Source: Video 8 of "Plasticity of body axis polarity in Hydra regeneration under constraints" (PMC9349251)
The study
The authors cut tissue rings from two Hydra, fuse them on a wire in chosen orientations, and film regeneration to ask how the body axis is set when the rings' original polarities or positions conflict.

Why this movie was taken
It follows actin organisation in a head-to-head doublet, in which the originally head-facing sides of two rings are joined and the originally foot-facing sides are the free ends. Animals are Hydra vulgaris (AEP) expressing lifeact-GFP in the ectoderm, labelling actin fibres. One ring also carries a fluorescent dextran tissue label. Spinning-disk confocal; the lifeact-GFP signal is projected from z-stacks. In the frames, left is lifeact-GFP alone (grey) and right is the overlay: lifeact-GFP green, labelled ring blue (the supplementary text gives the sides the other way round). Only tissue facing the objective is seen, and the sample can move or rotate. Clock: hours:minutes after excision, 06:15 to 39:30, about 15 min per frame. Scale bar length not available to us.

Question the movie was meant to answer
How are the ectodermal actin fibres arranged over time in a head-to-head doublet, and how does this relate to the body form that develops?

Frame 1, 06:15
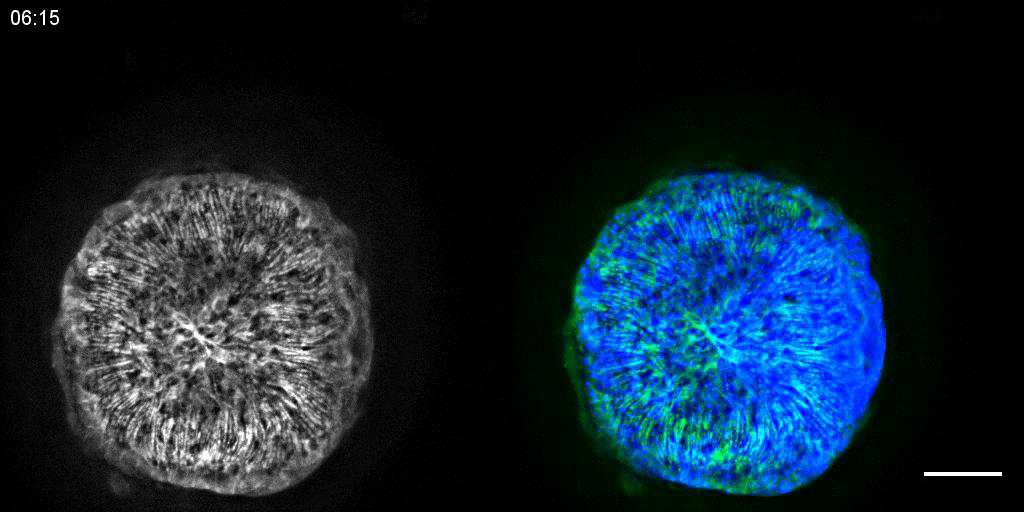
Hydra's body is a two-layered epithelial tube. Its ectodermal cells carry contractile actin bundles at their bases, the myonemes, which align between neighbours into long fibres parallel to the mouth-foot axis; endodermal fibres run around the tube. Lifeact-GFP here reports the ectodermal set. A cut piece normally remembers its polarity, remaking a head at its head-facing side and a foot at the other. This doublet sets the two cues in conflict: both head-facing sides are buried in the junction, and both exposed ends are foot-facing. The rings agree on the line along which their fibres run but oppose each other in direction, so the experiment asks where heads and feet form, and whether the inherited fibres match the resulting body.

At 06:15 the tissue is already a closed, rounded mass. Dextran-labelled tissue fills nearly all of the visible face, and ordered fibres converge from its rim toward the middle, so we are probably looking end-on at the labelled ring's sealed, foot-facing end. Around the focus the fibres give way to a disordered patch with a short, branched actin-rich seam, probably where the wound edges drew together. The outer tissue has thus kept its inherited alignment, while the closure site lacks it. No head or foot structure is visible yet, and the junction cannot be identified.

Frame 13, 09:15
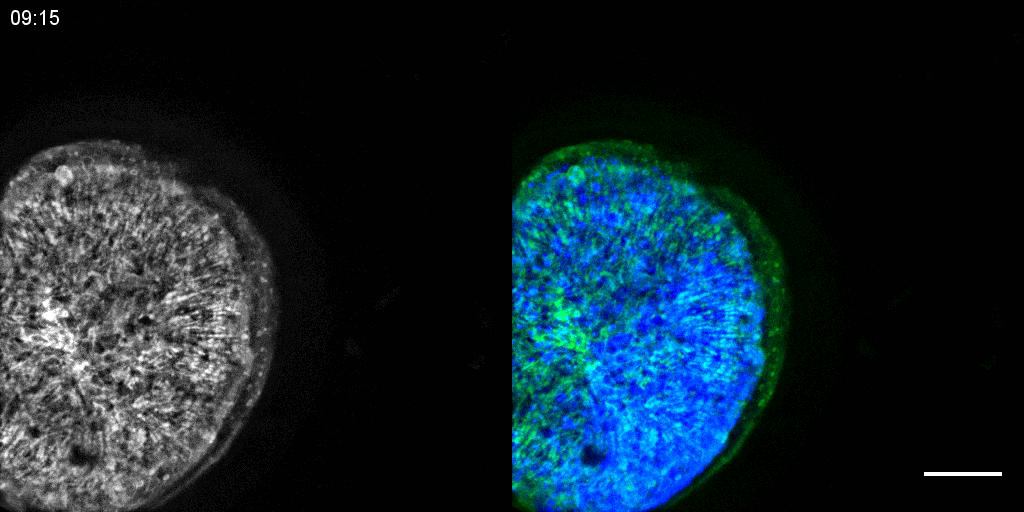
The two rings now behave as one closed, joined tissue, and the labelled ring still carries its inherited fibre pattern. A roll at about 08:15 briefly turned the doublet side-on: labelled and unlabelled tissue met at a sharp border with little mixing, and ectodermal fibres ran along the doublet's axis on both sides, apparently lining up across the junction. This fits rings opposed in direction but sharing a fibre axis. The same view supports the earlier reading of an end-on labelled cap, because fibres converged on an actin-rich, indented pucker at its free end, probably the closure site under contractile tension.

By 09:15 the cap faces us again, with a rim of unlabelled tissue behind it. Radial fibres persist at its periphery, while the centre remains disordered, its earlier narrow seam replaced by a patchier actin-rich focus. That suggests the closure is remodelling, though tilt and contraction also alter its appearance. Neither head nor foot is recognisable yet.

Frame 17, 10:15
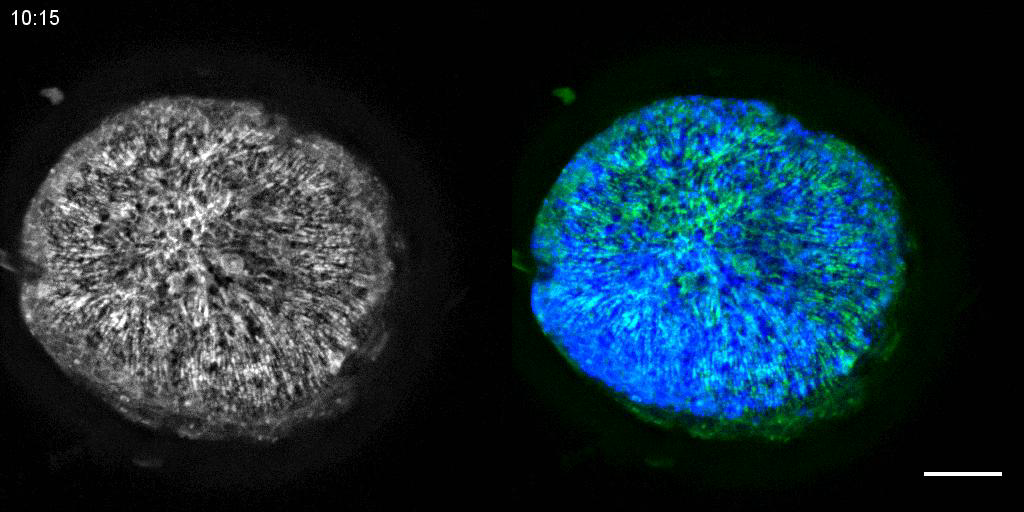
The labelled ring keeps its inherited fibre order and holds it around its sealed end, with no sign yet of reorganising toward a new axis. When the doublet rolled side-on at 10:00, long ectodermal fibres fanned out from the actin-rich pucker and ran on across the border into unlabelled tissue in nearly the same direction. This strengthens the view that the opposed rings share one fibre axis.

By 10:15 the whole cap faces us, and fibres converge from almost all sides on a disordered centre. Parallel fibres on a tube must meet like this when its end closes, so the foot-facing tip becomes a natural focus of the pattern. In other regenerating Hydra tissues, such aster-like foci can later coincide with a head or a foot, so the pattern alone does not predict which forms here.

The central actin looks less concentrated than at 10:00, perhaps because the tissue relaxed or tilted, so I would not yet call it remodelling. No head or foot is recognisable.

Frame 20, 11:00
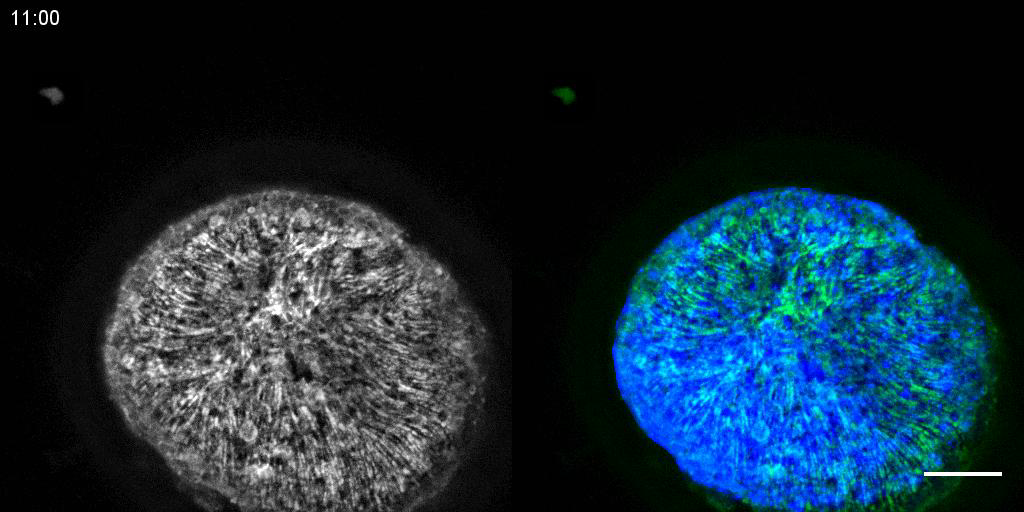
The labelled ring's foot-facing cap keeps its aster of ectodermal fibres, and order may be starting to extend inward toward the old closure site. At 10:30 the middle looked broadly disordered, with clear radial fibres only near the rim. By 10:45 fibres again pointed to a compact actin-rich focus, and at 11:00 they reach close to it from most sides, leaving a smaller irregular patch. Cells near the closure may be aligning their myonemes with already ordered neighbours, as in other regenerating Hydra tissue. However, the loss and return of order within half an hour is too fast to be confident of rebuilding; a shift in contraction, tilt or the depth captured by the projection could account for much of it.

The focus regained bright actin without any change in the surrounding pattern, which supports the earlier caution about reading its dimming as remodelling. The inherited axis is therefore still intact at this end, and neither a head nor a foot can be recognised.

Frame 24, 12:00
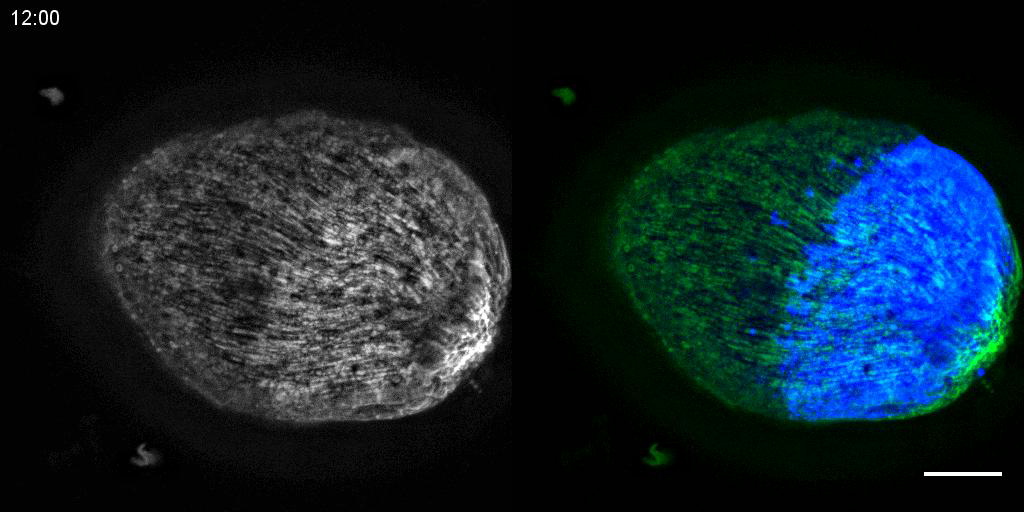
The two rings still share one fibre axis, and their ectodermal cells now appear mechanically continuous across the junction. When the doublet rolls side-on at 12:00, long fibres run from the unlabelled ring through a sharp border into dextran-labelled tissue, with no visible kink or disordered band, then converge on the actin-rich closure site at the labelled free end. Because fibres show an axis but not which way it points, myonemes from opposed rings can align while their head-foot polarities still conflict.

At 11:15–11:30 the cap seemed to lose its fibres, showing a honeycomb of cell outlines beside a small dark patch dotted with bright specks, yet a clear aster was back by 11:45. Cells at the cap may have been pulled wide for a short time: in other regenerating Hydra, contraction of the ordered fibres repeatedly stretches the cells at such actin foci for several minutes (PMC11925399). A projection that caught the cells' outer junctions rather than their basal myonemes would look similar, and both may apply. Such rapid recovery argues against disassembly, and makes my 11:00 suggestion of order spreading inward less secure. Neither a head nor a foot is recognisable.

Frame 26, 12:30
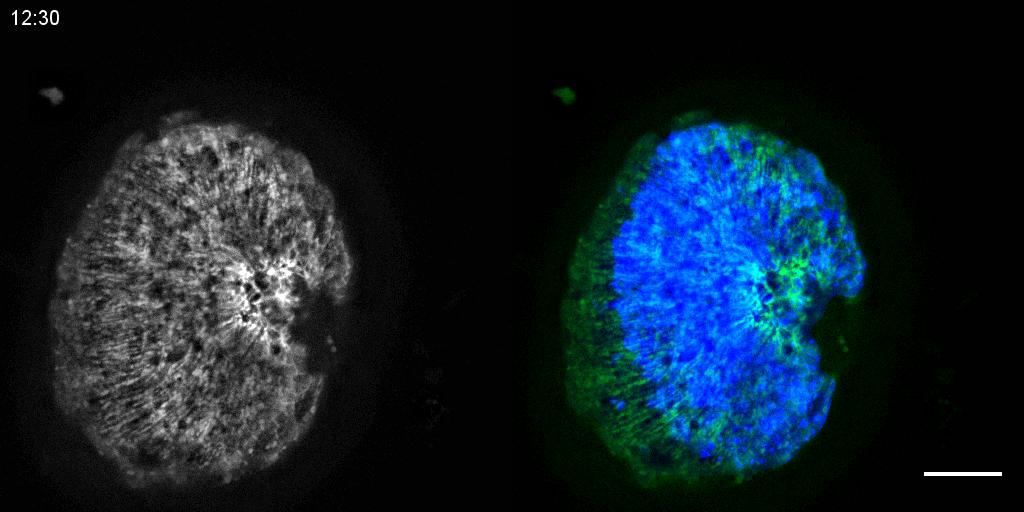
The tissue beside the labelled ring's old closure site has drawn in sharply or opened, while the fibre pattern around it survives. By 12:15 the doublet had rolled to present its cap, still with a smooth outline. At 12:30 that outline is puckered, a deep notch cuts in next to the focus, and bright actin strands there surround small dark gaps.

Myonemes shortening together would pull on this focus from all sides, so a strong contraction that stretches the focus and folds the cap inward is one explanation. The other is a rupture: in other work, regenerating Hydra tissue swells osmotically and bursts repeatedly, with holes opening only at actin foci and mostly at the future head (PMC11925399). A few small bright specks lie in the notch, perhaps shed cells or debris already there, but no larger spill is seen. Faint signal inside the notch suits a fold lying below the captured depth, so I cannot choose between them.

Either way, this end looks like a mechanical weak point. The radial fibres still run outward into the unlabelled rim, so the inherited axis is kept, with no recognisable head or foot.

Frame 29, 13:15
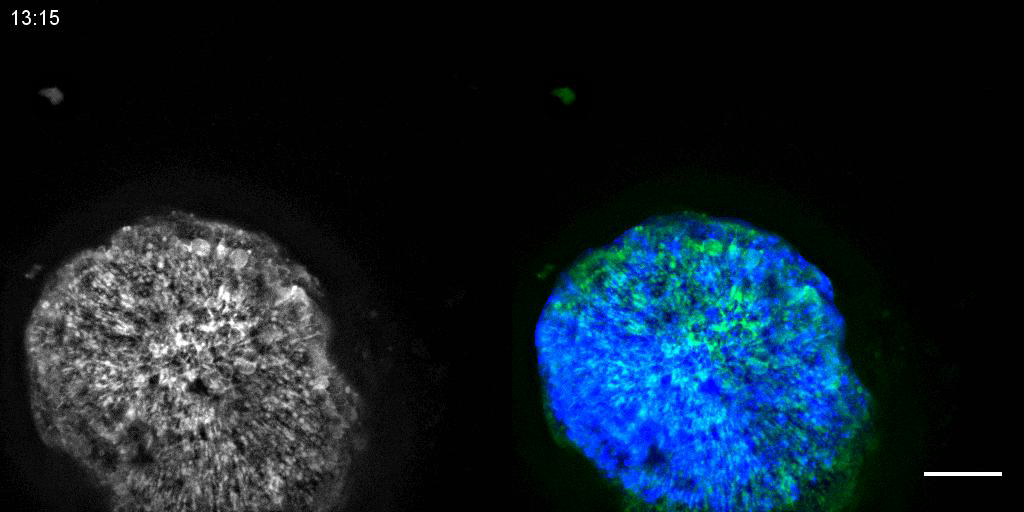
The labelled cap re-expanded quickly after its sharp indrawing. By 12:45 the deep notch had shrunk to a shallower dent, and the closure site lay exposed as a broad, irregular actin meshwork. So fast a recovery, with the surrounding fibres intact, fits a contraction that folded the cap and then relaxed. It does not exclude a small tear that resealed, since regenerating Hydra can reseal within minutes: a few bright specks lie just outside the dent from 12:45 to 13:15, perhaps shed cells, and a small dark gap still lies beside the focus. The specks hold their place while the tissue moves, so they could also be older debris.

By 13:00 bright actin had gathered again at the focus, and at 13:15 the ectodermal fibres still converge on it, most clearly from the side away from the free margin. The closure site therefore remains poorly ordered while the inherited aster survives another large deformation. Dextran is patchy around the focus, perhaps from uneven labelling. The tissue has drifted partly out of view and shows shallow dents on opposite flanks, but no recognisable head or foot.

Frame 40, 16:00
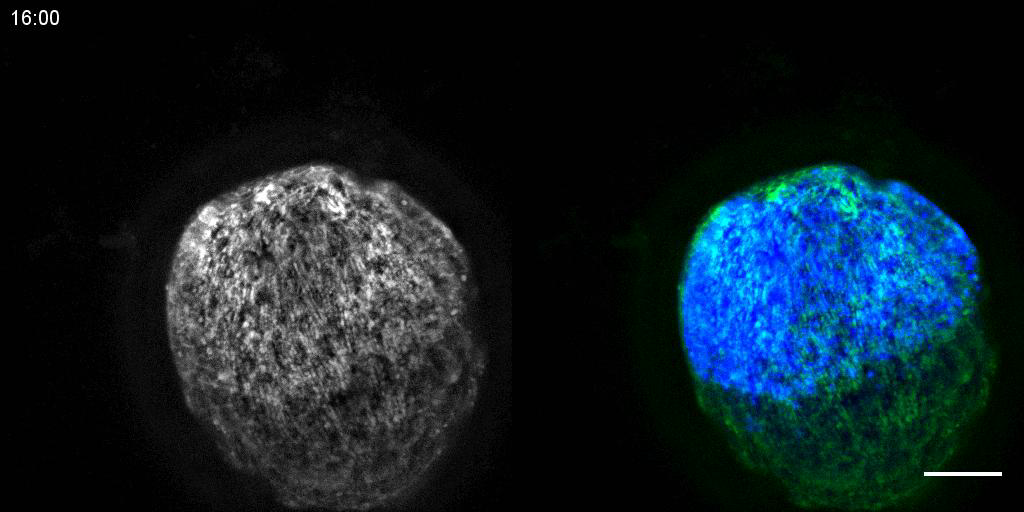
The labelled ring holds its inherited fibre order through more than two hours of repeated, reversible deformation, then shows again that this order follows the doublet's long axis. The margin beside the closure site is drawn in at 14:00 and more deeply at 15:45, and at 14:30 the cells around the site show a honeycomb of outlines, as they did at 11:30, so contractions probably stretch this site again and again. Between these episodes ectodermal fibres keep converging on the cap, most crisply around 14:15, while the old closure site stays a broad, irregular actin meshwork. Its cells have probably not agreed on a shared myoneme direction, so neighbouring order has not visibly spread into the defect.

The small gap beside the focus persists as a slit poor in lifeact-GFP, but dextran fills it. That makes it more likely a spot with little basal actin than the unsealed tear I allowed for at 13:15. A larger patch near the margin, dim in both signals from 14:30, suits a shallow fold.

By 16:00 the doublet has rolled side-on: fibres run from the actin-rich free end toward a still-sharp border, and fainter ones continue the line beyond it. The rings have therefore mixed little, and neither head nor foot is recognisable.

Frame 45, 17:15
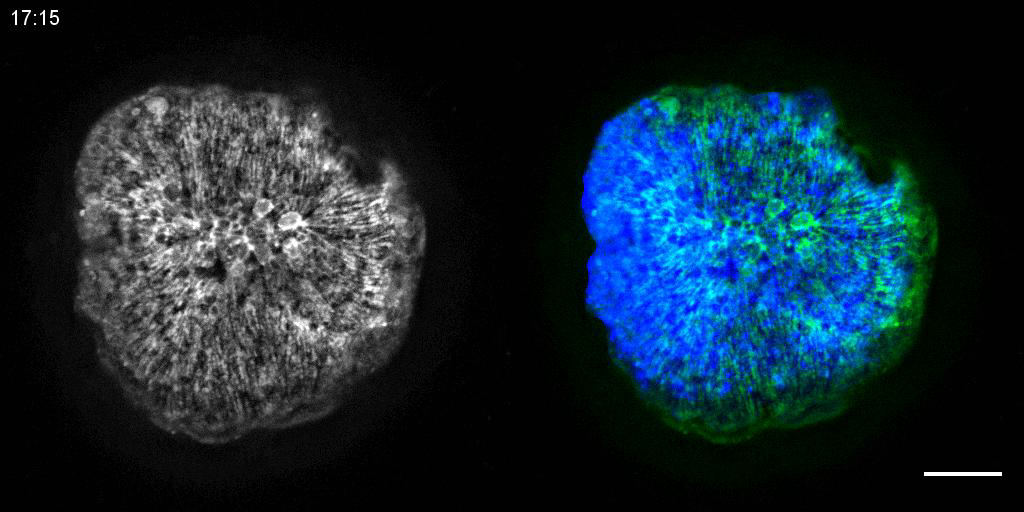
The labelled ring's ectoderm is now ordered much closer to its old closure site, and the remaining defect looks elongated rather than like a single point. From 16:15 to 16:45 the cap faces us again with two separate centres, the actin-poor, dextran-filled slit and a bright actin focus nearer the unlabelled tissue. By 17:00 fibres fan away from each, and at 17:15 straight fibres approach the strip between them from both flanks. This probably reflects myonemes aligning with ordered neighbours, leaving disorder along the closure line. Two half-asters would together give the one aster that a closed tube end requires; in other regenerating Hydra, such pairs can merge. Tilt and projection depth may account for some of the added crispness.

Rounded, actin-outlined cells appear in the strip at 17:00 and 17:15, perhaps shedding or loosely attached. The marginal notch vanishes at 17:00 and returns, favouring a fold over a lasting tear. Neither head nor foot is recognisable.

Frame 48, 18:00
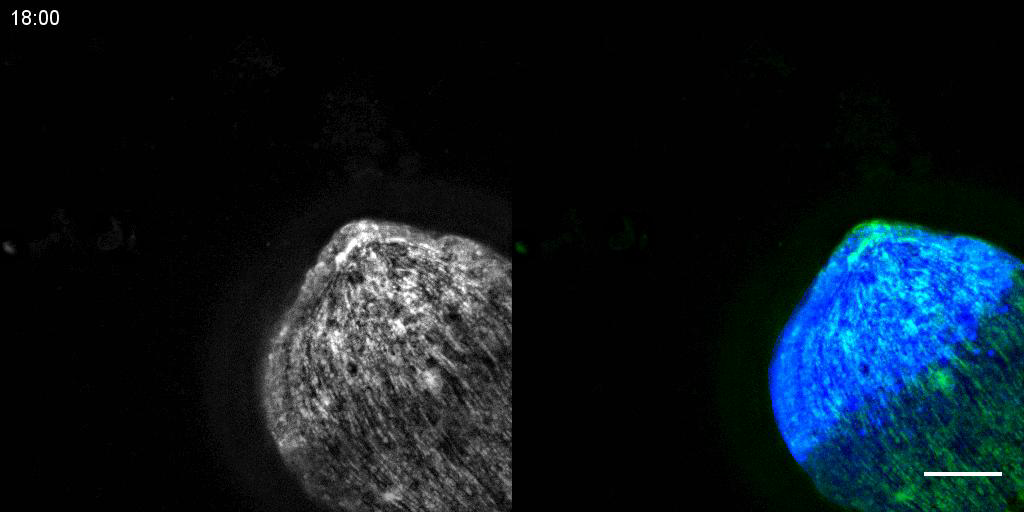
Cells along the labelled ring's closure line have now built ordered ectodermal fibres across most of the disordered strip. By 17:30 straight fibres run obliquely from the bright actin focus toward the actin-poor slit, and at 17:45 they are clearer, with few rounded cells left. Because the order holds across two frames with the cap facing us, local myoneme alignment is likelier than a tilt effect, though focal depth may still contribute.

These bridging fibres weaken my half-aster reading, because two half-asters would have fibres crossing the line between them. Fibres still fan out from the bright focus. At the slit they enter along the bridge and spread away on the far side, so the slit need not be a second centre; it may be a gap with little basal actin lying within one aligning bundle. The fibres are still too patchy to settle this. The slit persists, still filled with dextran.

At 18:00 the doublet has rolled side-on, partly out of view. Fibres continue across the sharp border, so the shared axis remains, and the labelled end tapers to a blunt, actin-rich tip. That could be contraction or early shaping of an end; no foot or head is recognisable.

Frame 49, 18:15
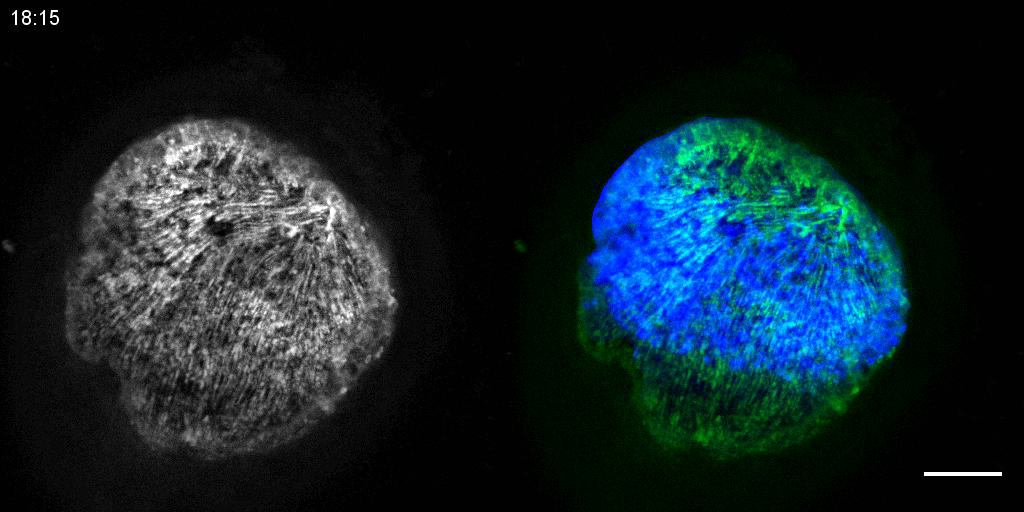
The labelled ring's ectodermal cells now hold a clear array of parallel fibres between the bright actin focus and the actin-poor slit at the old closure site. With the cap facing us again, straight fibres run from the focus to the dextran-filled slit. The bridge seen at 17:30 and 17:45 has therefore survived a roll away and back, which makes real myoneme alignment more convincing than a projection effect.

Fibres fan outward from the bright focus, but at the slit they run past on both sides and spread away beyond it, with no turning of direction around the gap. This favours one aster centred on the focus over two, with the slit now a gap inside an ordered bundle. The fan and the bridge merge near the junction into one set that continues into the unlabelled ring, so the inherited axis still holds.

Dextran is weak along the bridge and beyond it, from uneven labelling or unlabelled tissue reaching the closure. The blunt taper of 18:00 cannot be judged from this angle, and neither head nor foot is recognisable.

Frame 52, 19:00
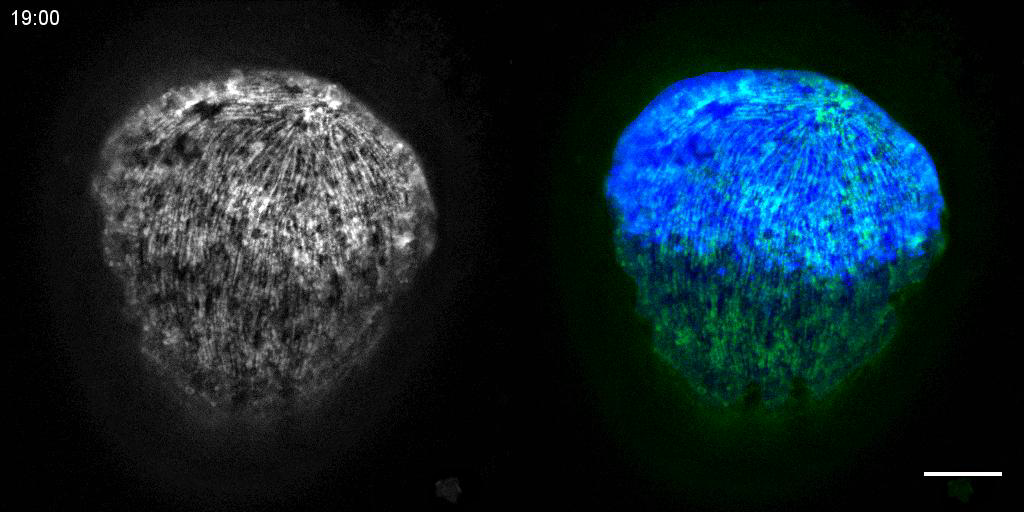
The labelled ring's ectodermal fibres are now organised around the bright actin focus, which sits at the tip of the tissue. When the doublet lies side-on at 18:30, its labelled end tapers to this focus, as at 18:00, and fibres cross the border into the unlabelled ring without a break. The repeated taper may be early shaping of an end, but contraction could also produce it, and by 19:00 the cap looks rounded again in an oblique view.

The bridge toward the actin-poor slit survives this roll too. At 18:45 and 19:00 fibres beside it bend smoothly into the long-axis array, so neighbouring myonemes are probably turning gradually to reconcile the two directions. Fibres still pass the slit without changing direction around it, which supports a single aster at the focus.

Dextran now fills most of the bridge, so its weakness at 18:15 was more likely uneven signal than invading unlabelled tissue. Neither head nor foot is recognisable.

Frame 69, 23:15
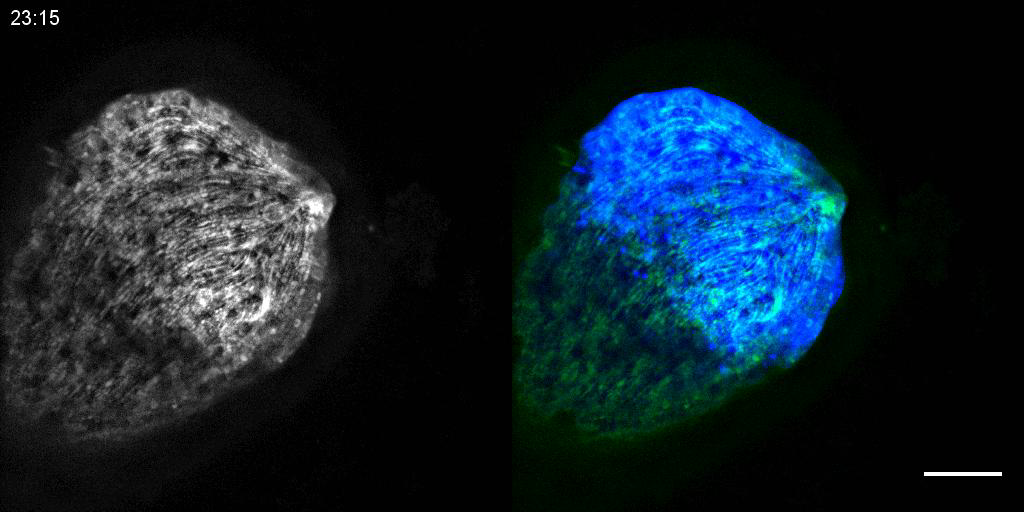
The labelled ring's free end is now organised by a single aster around one dominant actin focus, which by 23:15 sits on a small, pointed protrusion. Ectodermal fibres curve in from both flanks to meet there, so shortening myonemes could pull the tissue into a tip. This is sharper than the blunt taper of 18:00 and 18:30 and may be early shaping of an end, but one frame cannot exclude a transient contraction. The dextran-filled, actin-poor slit is still recognisable at 22:00–23:15, lying among straight fibres that run past it to the focus, so it was a gap within the array and no rival aster remains there.

The tissue beside the focus has drawn in again, and for far longer than at 12:30. From 20:15 to 23:00 a deep notch appears beside the focus almost every time the cap faces us, while the outline looks smooth at 22:00, 22:30 and 23:15, when the doublet has rolled. A hollow that comes and goes with the view for nearly three hours is more likely a fold on one flank than a tear, although a rupture within it cannot be excluded.

When the doublet stretches out side-on at 19:30, fibres run straight across the fairly sharp dextran border, so the shared axis holds. Neither head nor foot is recognisable.

